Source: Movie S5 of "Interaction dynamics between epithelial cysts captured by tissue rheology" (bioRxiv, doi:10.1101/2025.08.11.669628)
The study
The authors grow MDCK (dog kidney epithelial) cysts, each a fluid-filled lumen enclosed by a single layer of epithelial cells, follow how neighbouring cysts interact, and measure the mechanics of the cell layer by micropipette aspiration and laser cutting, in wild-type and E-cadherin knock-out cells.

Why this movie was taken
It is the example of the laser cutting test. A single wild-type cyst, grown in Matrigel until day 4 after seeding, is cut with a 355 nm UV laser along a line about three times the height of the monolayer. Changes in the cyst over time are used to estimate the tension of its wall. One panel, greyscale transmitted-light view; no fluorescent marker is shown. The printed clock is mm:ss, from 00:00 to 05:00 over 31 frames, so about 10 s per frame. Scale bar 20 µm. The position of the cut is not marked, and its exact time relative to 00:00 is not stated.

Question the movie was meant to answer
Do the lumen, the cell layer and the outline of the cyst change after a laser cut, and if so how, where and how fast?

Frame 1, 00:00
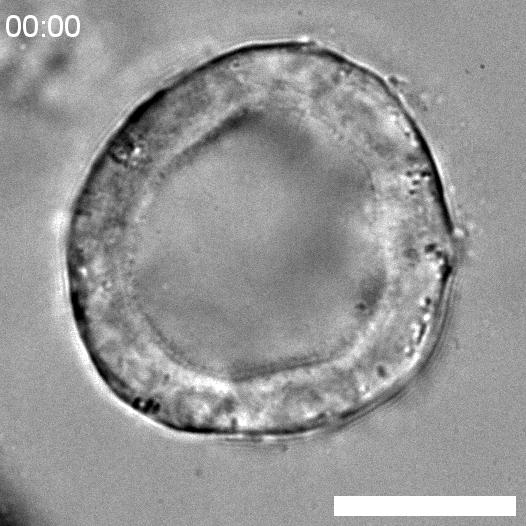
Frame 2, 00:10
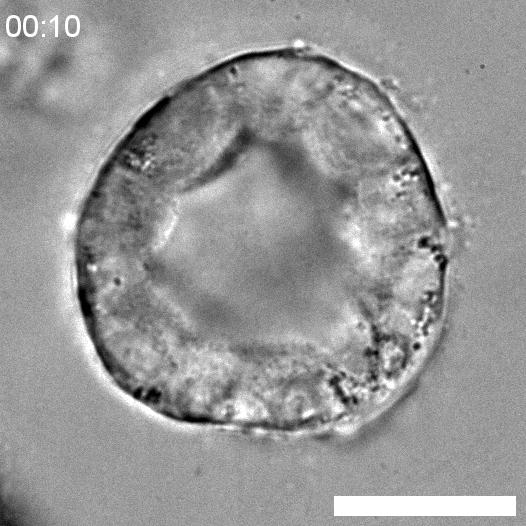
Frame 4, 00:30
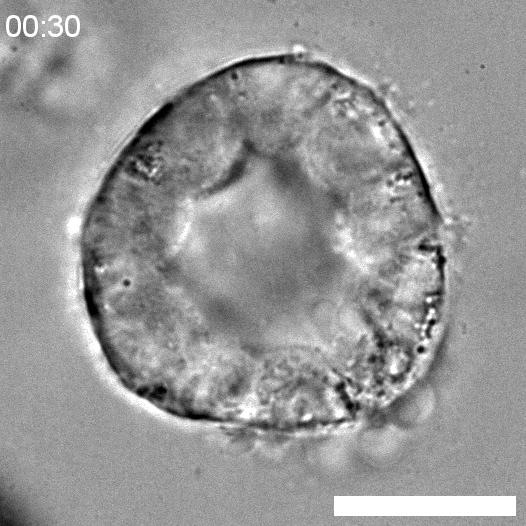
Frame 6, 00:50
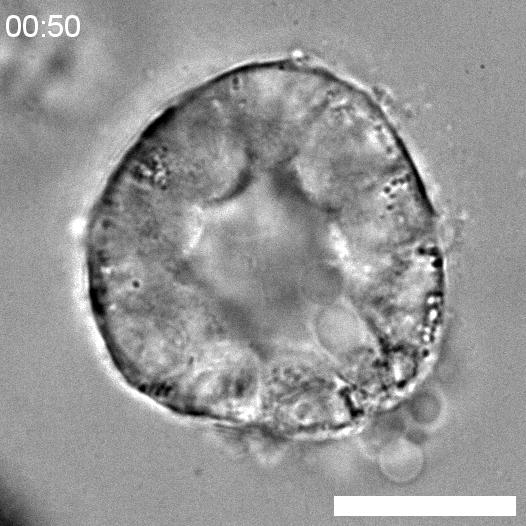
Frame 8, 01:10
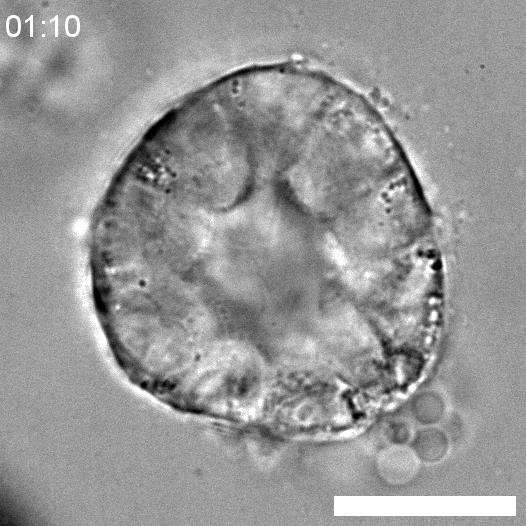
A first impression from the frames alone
The cyst deflates almost to the size set by its cell volume alone, so the end state may be geometric as well as mechanical. Seen: the cyst goes from about 42 µm across with a 28 µm lumen to about 37 by 40 µm with a lumen of about 8 by 16 µm. Inference: if both are treated as near-spherical or ellipsoidal with depth equal to width, the wall volume is about 27,000 µm³ at the start and about 28,000 µm³ at the end, which is conserved within error. The outer volume lost (about 10,000 µm³) roughly matches the lumen volume lost (about 11,000 µm³). Fluid therefore probably left the cyst rather than entering its cells. A lumenless ball of the same cells would be about 37 µm across. The basal outline is thus already close to its geometric floor, and late slowing could reflect running out of lumen rather than exhausted tension. This matters if outline change is used to estimate tension.

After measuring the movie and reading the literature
Cut cyst shrinks to its cells' own volume
In the one laser-cut kidney-cell cyst filmed, nearly all the central fluid is lost but the width falls by only about a tenth, as expected if the cells keep their volume and fill the space; this can explain where the outline stops, but not why draining slows so early.

A kidney-cell cyst is a bag of fluid inside one layer of cells. When the layer is cut, fluid can leave but the cells remain. The first reader proposed that the cyst shrinks almost to a solid ball of its own cells, and that late slowing may reflect geometry as much as spent tension. Only one cut cyst, in one plane, can be examined; 3D volume and an open channel could not be tested.

The size part holds in this cyst. Its equivalent diameter falls from 43.2 to 38.6 µm and its lumen from 27.9 to about 7 µm. Treated as near-spheres, the cyst loses 12.1-12.6 thousand µm³ and the lumen 11.2 thousand. Wall volume stays within about 5% of its start at all five later traced times, with an uncertainty of 10-15%. A lumenless ball of this wall would be 38.5-38.9 µm wide, so the outline is at its floor within error. It ends slightly below it, and the wall 3-5% low, so small real loss is possible. A flat wall does not fit, and cells absorbing the fluid would need 36% more wall.

The authors' 28 cysts give an indirect check: basal length falls to about 0.91 and height doubles (Fig. S5C). Constant wall volume with 0-5% residual lumen predicts height rising 1.8-2.4 times. Only medians were compared.

The timing part splits. The outline is within 1% of its floor by 90 s, so its later stillness fits geometry. Drainage does not. Under the authors' pressure-flow law, constant tension and an unchanged cut would empty the lumen at about 16 s; refitted later, at 79 s and then 204 s. Each time lumen remains beyond that; the final interval is not decisive. Falling tension, a clogging cut or a resisting wall must contribute. Blebs sit at the cut and the authors state that cut geometry was assumed constant, but the movie cannot choose.

The paper already plots lumen volume, basal shrinkage and height (Figs 3F, S5C). No wall-volume balance or floor was found in what was read. Tension is computed from lumen volume, not outline, so the first reader's main concern misses. A narrower one survives: 'L << Lbase' (Fig. 4A) sits badly with doubled height and a 9% basal change.

The nearest paper opened, PMC12238380, drains 27 MDCK cysts the same way; the balance and floor are what is added. Constant cell volume over minutes is expected, so the finding is mostly ordinary, useful as a check on the assay.

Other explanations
1) Tension exhaustion alone sets the end state (authors' relaxed-state reading). For: early, large loss of outflow. Against: final outline coincides with the volume floor. As sole cause of final size about 0.15; as one cause of the timing, quite possible.
2) The cut narrows or clogs. For: blebs and debris at the cut corner and a round body inside the lumen; the authors call drainage sensitive to cut geometry, assumed constant. Against: lumen keeps shrinking to the end. As a major cause of slow drainage about 0.5; channel not visible, untested.
3) Luminal fluid enters the cells. Against: needs +36% wall volume and little outline shrinkage; measured -3 to -5%. Under 0.05; swelling of up to about 10% is not excluded.
4) Depth changes (flattening, bulging) or a shift off the equator, with the balance a coincidence. For: no z-stack, and focus stability not established. Against: balance within about 5% at all 5 later traced times, though these share one tracer and one depth assumption. About 0.15.
5) Matrigel or basement membrane halts the outline. For: a bright ball at the left pole moves with the outline, so something outside is attached; cysts were grown in Matrigel. Against: no reason to stop at the volume floor. About 0.1.
6) Small real wall loss by cell lysis or blebbing. For: wall 3-5% low, debris outside. Against: within tracing error. About 0.4 as a minor addition, compatible with the main claim.

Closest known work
Nearest is PMC12238380 (opened, passages): same group, laser drainage of 27 MDCK cysts, lumen volume over time, Hagen-Poiseuille, 65 Pa. Same cell type and assay. Left as new: the wall-volume balance, the outline's geometric floor, and the failure of constant-tension emptying, here in 1 cyst.
PMC12807866 (opened, passages): pancreatic organoids cut by laser, with 3D stacks for lumen volume and pressure. Has z; no wall balance in passages returned.
PMC11999871 (opened, passages): intestinal organoids; lumen volume before and after laser breakage (11 bulged) used to infer swelling within a vertex model. Closest idea that cell mechanics and shape set the residual lumen; different tissue, no outline-floor test in passages read.
PMC8460836 (opened, passages): MDCK lumen shape and apical area; no cut drainage in passages returned.
Mukenhirn 2024 (Dev Cell), the cited drainage method, could not be read, so priority there is unknown.

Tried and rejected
First automatic contour cut inside the cyst at the lower-right corner in late frames; replaced by hand traces with edge refinement. Lumen inferred from outer volume alone goes negative from frame 15: the outline cannot resolve the last few percent. In-plane area conservation rejected. Stage drift excluded. Constant-tension, constant-channel emptying rejected for the first three intervals, not for 150-210 s. Central contrast is not a clean focus test. Frame 1 may be before or after the cut; if the cut came later than 00:00 the first outflow is a lower bound, which strengthens the early slowing.

